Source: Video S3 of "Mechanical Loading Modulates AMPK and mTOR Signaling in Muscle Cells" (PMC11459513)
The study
The authors grow rat L6 myoblasts on flexible membranes, stretch them by vacuum with a FlexCell system (static loading of 2%, 5% or 10%), and examine proteins, energy-related signalling and mitochondria.

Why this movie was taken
It is the merged version of two companion videos, one of cell morphology and one of the TMRM signal. Near-confluent L6 cells received 1 h of static loading (10% according to the text) in the presence of 20 nM TMRM. The membrane was then cut out, moved to a 6-well plate and imaged live in an Incucyte S3. Single panel: the greyscale image shows the cells; red is taken to be TMRM, a dye that reports mitochondrial membrane potential. One image per hour for 6 h; the printed clock runs from 0 h to 6 h, with zero presumably the start of imaging after loading. Scale bar 100 µm. No unloaded control is shown in this file.

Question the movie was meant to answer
Do cell shape and the TMRM signal change over the hours after loading, and if so, how and when?

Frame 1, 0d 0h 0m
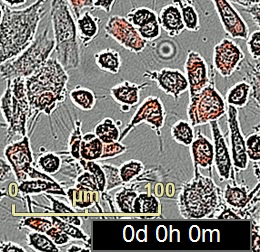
L6 myoblasts are rat muscle precursors that normally lie flat and spindle-shaped, held by integrin adhesions that link the membrane below to contractile actin. Stretch pulls on this linkage, and in other cell types the strain reaches signalling, ATP demand and mitochondria. Respiring mitochondria pump protons and keep their matrix negative, so the cationic dye TMRM accumulates there; at 20 nM, a brighter cell probably has more polarised mitochondria, although cell thickness, mitochondrial content and plasma-membrane potential also count. The experiment asks how shape and this potential develop after the load is removed.

At the start of imaging, many cells are contracted rather than spread. Compact, rounded cells with knobbly or blebbed edges sit apart on bare substrate, and one retracting cell has left a fan of thin, straight fibres, which are probably still anchored at old adhesion sites. A few neighbours remain broad and flat, and others are spindle-shaped. TMRM is uneven: several polygonal and elongated cells retain clear signal, while many rounded cells and the flattest ones show little. Mitochondrial state therefore differs from cell to cell and does not simply follow shape. Loading could have caused the retraction, but so could cutting out, cooling or transferring the membrane, and no unloaded control separates these.

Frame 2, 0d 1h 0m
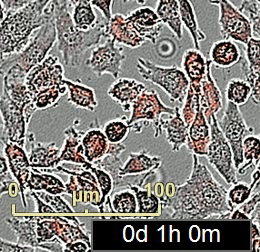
The myoblasts are re-spreading, so much of the initial contraction was reversible and those cells were alive. Several formerly compact, knobbly cells now lie flat with spiky or tapered edges, one has extended a broad polarised front, narrow spindles have widened, and bare gaps cover roughly a quarter to a third less area. Near the scale bar, a large granular, rounded cell appears to have become a broad, thin sheet. In other spreading cells, integrins re-engage the substrate while actin polymerisation pushes the edge outward and contractility eases; that is probably happening here.

Recovery is not uniform. Some cells remain round, and one TMRM-positive polygonal cell has newly rounded up, perhaps for division or through detachment.

TMRM spreads out with the cells. In the separate TMRM record of this field the brightest areas dim by about 30%, while the signal summed over the field changes by only about 10%. Spreading thins the cell and lowers signal per area, so dilution probably explains most of the dimming and general depolarisation looks unlikely. Without an unloaded control, recovery from handling fits as well as recovery from load.

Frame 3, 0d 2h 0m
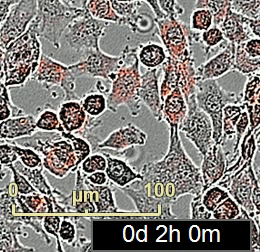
The myoblasts have moved from retraction back to normal adherent life: most keep spreading, and some appear to have divided. The TMRM-positive polygonal cell in the centre and its knobbly neighbours now lie flat with few blebs. Several cells have smooth, inward-curving edges between their attachment points, which suggests that contractile actin is again pulling against firm adhesions.

Two rounded cells have each been replaced by a pair of smaller rounded ones, as expected after cytokinesis, although hourly images do not show the furrow. One of them is the TMRM-positive polygonal cell that had newly rounded an hour earlier, so its rounding was probably mitotic entry, and both daughters carry TMRM. Some of the rounding I read as incomplete recovery was therefore probably mitosis too. The cell that had extended a broad front has now rounded up, perhaps to divide. A different TMRM-positive cell, in the row beside the gap, has stayed round since the start without splitting, so mitotic delay or weak adhesion remains possible there.

TMRM persists through flattening, often around the nucleus, where mitochondria usually cluster, and the signal summed over the field stays near its starting level. Spreading thus shows no obvious cost in membrane potential, but cell-to-cell differences remain.

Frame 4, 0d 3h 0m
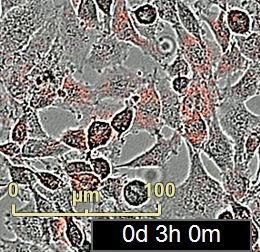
The myoblasts are rebuilding a continuous layer, with late re-spreading and cell division running side by side. The knobbly upper-left cell is now a broad, thin sheet. The row of three rounded cells has become angular, tapered or flat, including a TMRM-positive one that shows no clear split, so slow re-adhesion now seems likelier there than mitotic delay. The lone cell in the central gap has drawn out a long, thin tail, probably still held by old adhesions as the body advances.

Both pairs of small round cells have flattened, supporting their reading as daughters. The round cell that earlier extended a broad front has been replaced by a much smaller round one beside a flatter neighbour, probably a division. A tapered, TMRM-poor cell has newly rounded, perhaps entering mitosis.

TMRM persists in the spread cells and the flattened daughters, giving no sign of delayed, general depolarisation. Normal cycling and migration could explain these changes without a load-specific response.

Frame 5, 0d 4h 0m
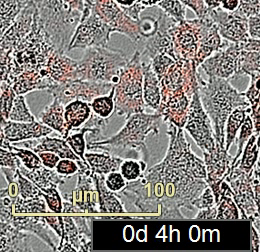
The myoblasts continue to cycle and remodel their adhesions while the layer stays attached. The TMRM-poor cell that had rounded near the scale bar is now two touching round cells, so its rounding was mitosis. Neither daughter shows much TMRM, so low signal did not prevent division. The small round cell left by the earlier division has flattened. One TMRM-bright oval cell appears replaced by two compact, TMRM-positive cells, a possible division, although migration could also pair them.

Two of the three cells I described as slowly re-adhering have rounded again, one on a thin tether, so steady re-adhesion was too simple; fluctuating contractility or late mitotic entry also fits. The cell in the central gap has spread, its long tail giving way to short fibres.

TMRM persists around nuclei in the same flat cells, so four hours bring no general depolarisation. Without an unloaded control, none of this is specific to loading.

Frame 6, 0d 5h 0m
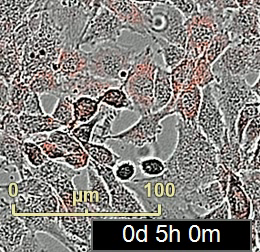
The myoblasts keep dividing and re-spreading within a connected layer. The two TMRM-poor daughters near the scale bar have moved apart and one is now oval, as expected after cytokinesis, though neither has flattened. The compact TMRM-positive pair has become angular and flatter against its neighbours, which strengthens the division reading without proving it.

The two cells that had re-rounded are now angular or elongated again, with no visible split. Late mitotic entry therefore looks less likely for them, and fluctuating contractility or adhesion fits better. Between them and the gap, a narrow triangular cell has broadened beside a thin, ribbed sheet, probably a ruffling or partly retracting protrusion. The flat cell just below has drawn into a compact lens, so local contraction continues alongside spreading.

TMRM persists around nuclei in the same flat cells and in the spreading pair. Five hours in, there is still no sign of general depolarisation, nor of anything attributable specifically to loading.

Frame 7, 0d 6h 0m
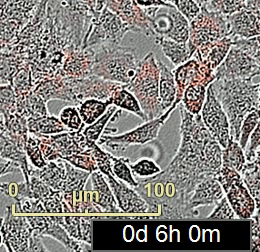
The myoblasts end the series still adherent and remodelling. The two TMRM-poor daughters near the scale bar are re-attaching: one now appears as a tapered spindle, the other has pointed ends, so both are leaving mitotic rounding about two hours after the division was seen. The compact TMRM-positive pair has flattened further into its neighbours.

Contraction continues alongside. The ribbed sheet has largely gone, leaving short, knob-tipped fibres along the narrow cell's straight edge, so it was probably retracting rather than ruffling. The cell in the central gap has drawn from a broad, bumpy shape into a smooth-edged spindle, probably under tension between adhesions. A flatter cell beside the left gap has newly rounded, for division or by local detachment.

TMRM persists in the flat cells. It looks denser in the right-hand cluster, where cells have become more compact; the brightest parts gain about 10% while the cluster's summed signal barely changes, which favours thickness over hyperpolarisation. Over six hours, shape recovered early and then fluctuated. The brightest TMRM areas fell to about half, but the signal summed over the field stayed within about a fifth of its start, so there was redistribution and at most modest loss; an unloaded control is needed to link either to loading.

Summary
L6 myoblasts grip the membrane through integrin adhesions coupled to contractile actin, and their respiring mitochondria hold a negative potential that accumulates TMRM. At 0 h many cells were contracted, knobbly and separated, some with fibres still reaching old attachment sites, while a few stayed flat. By 1–2 h most were re-spreading, probably as adhesions re-formed and actin pushed their edges outward, so the contraction was largely reversible. By 3 h they formed a connected layer with some gaps, and by 6 h bare area had shrunk by roughly three quarters. Division overlapped with recovery: round cells were replaced by pairs at 2 h, one of them a TMRM-positive cell that had rounded at 1 h; another division was probable by 3 h, and a TMRM-poor cell had become two by 4 h. Those daughters separated by 5 h and were tapering and re-attaching by 6 h. A few cells beside the central gap kept rounding, elongating or retracting. TMRM stayed uneven between cells, becoming more diffuse and often perinuclear as cells flattened, but persisted to 6 h.

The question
The movie answers partly. Shape changes clearly: the 0 h and 2 h frames show contracted cells becoming spread, and 3–6 h shows a mostly flat layer with local division and contraction. TMRM changes mainly in distribution. In the TMRM-only companion video of the same field, the brightest areas dim by about 30% in the first hour and to about half by 6 h, while the signal summed over the field stays within about a fifth of its start. Spreading of the same dye over thinner cells explains most of this. One flat cell bordering the central gap still lost about a third of its signal between 2 h and 6 h, whereas another flat cell barely changed, so modest depolarisation, bleaching or dye loss in some cells cannot be excluded. A very bright speck kept its brightness from 1 h on, so a failing lamp or lost focus is unlikely to explain the dimming. Attribution to loading is not answered: neither companion is an unloaded control, there is no pre-load image, and membrane cutting and transfer could cause the initial retraction.

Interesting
1. Low TMRM can accompany division. The TMRM-poor round cell at 3 h gave two TMRM-poor daughters, while a TMRM-positive cell gave two TMRM-positive ones by 2 h. In lymphocytic leukaemia cells, mitochondria hyperpolarise from G2/M until metaphase ends (PMC7536222), so low signal in a mitotic cell is unexpected. These cells may have lower potential, fewer mitochondria or greater dye export. The divisions are fairly certain, their meaning uncertain. Normalise TMRM to a potential-independent mitochondrial label, add FCCP and an efflux inhibitor, and track lineages.

2. Several divisions fall within the first four hours. In dense epithelia, stretch gives a burst of mitoses within about an hour by releasing G2 cells, through E-cadherin and Wee1 and, in parallel, Piezo1 (PMC7617330); in L6 myoblasts, 6 h of cyclic stretch raised proliferation at 15% and lowered it at 20% (PMC6032393). Here ordinary cycling of growing myoblasts explains it equally well. My confidence in a load effect is low. Count mitoses every few minutes with a cell-cycle reporter, in loaded and mock-handled cells, with and without Piezo1 inhibition.

3. Neighbouring cells beside the central gap repeatedly round and elongate without visibly splitting (2–6 h). They may have weak adhesions or fluctuating contractility. I am moderately sure of the behaviour, less so of individual identities at hourly sampling. Image paxillin and actin at short intervals, with ROCK inhibition and traction-force measurement.

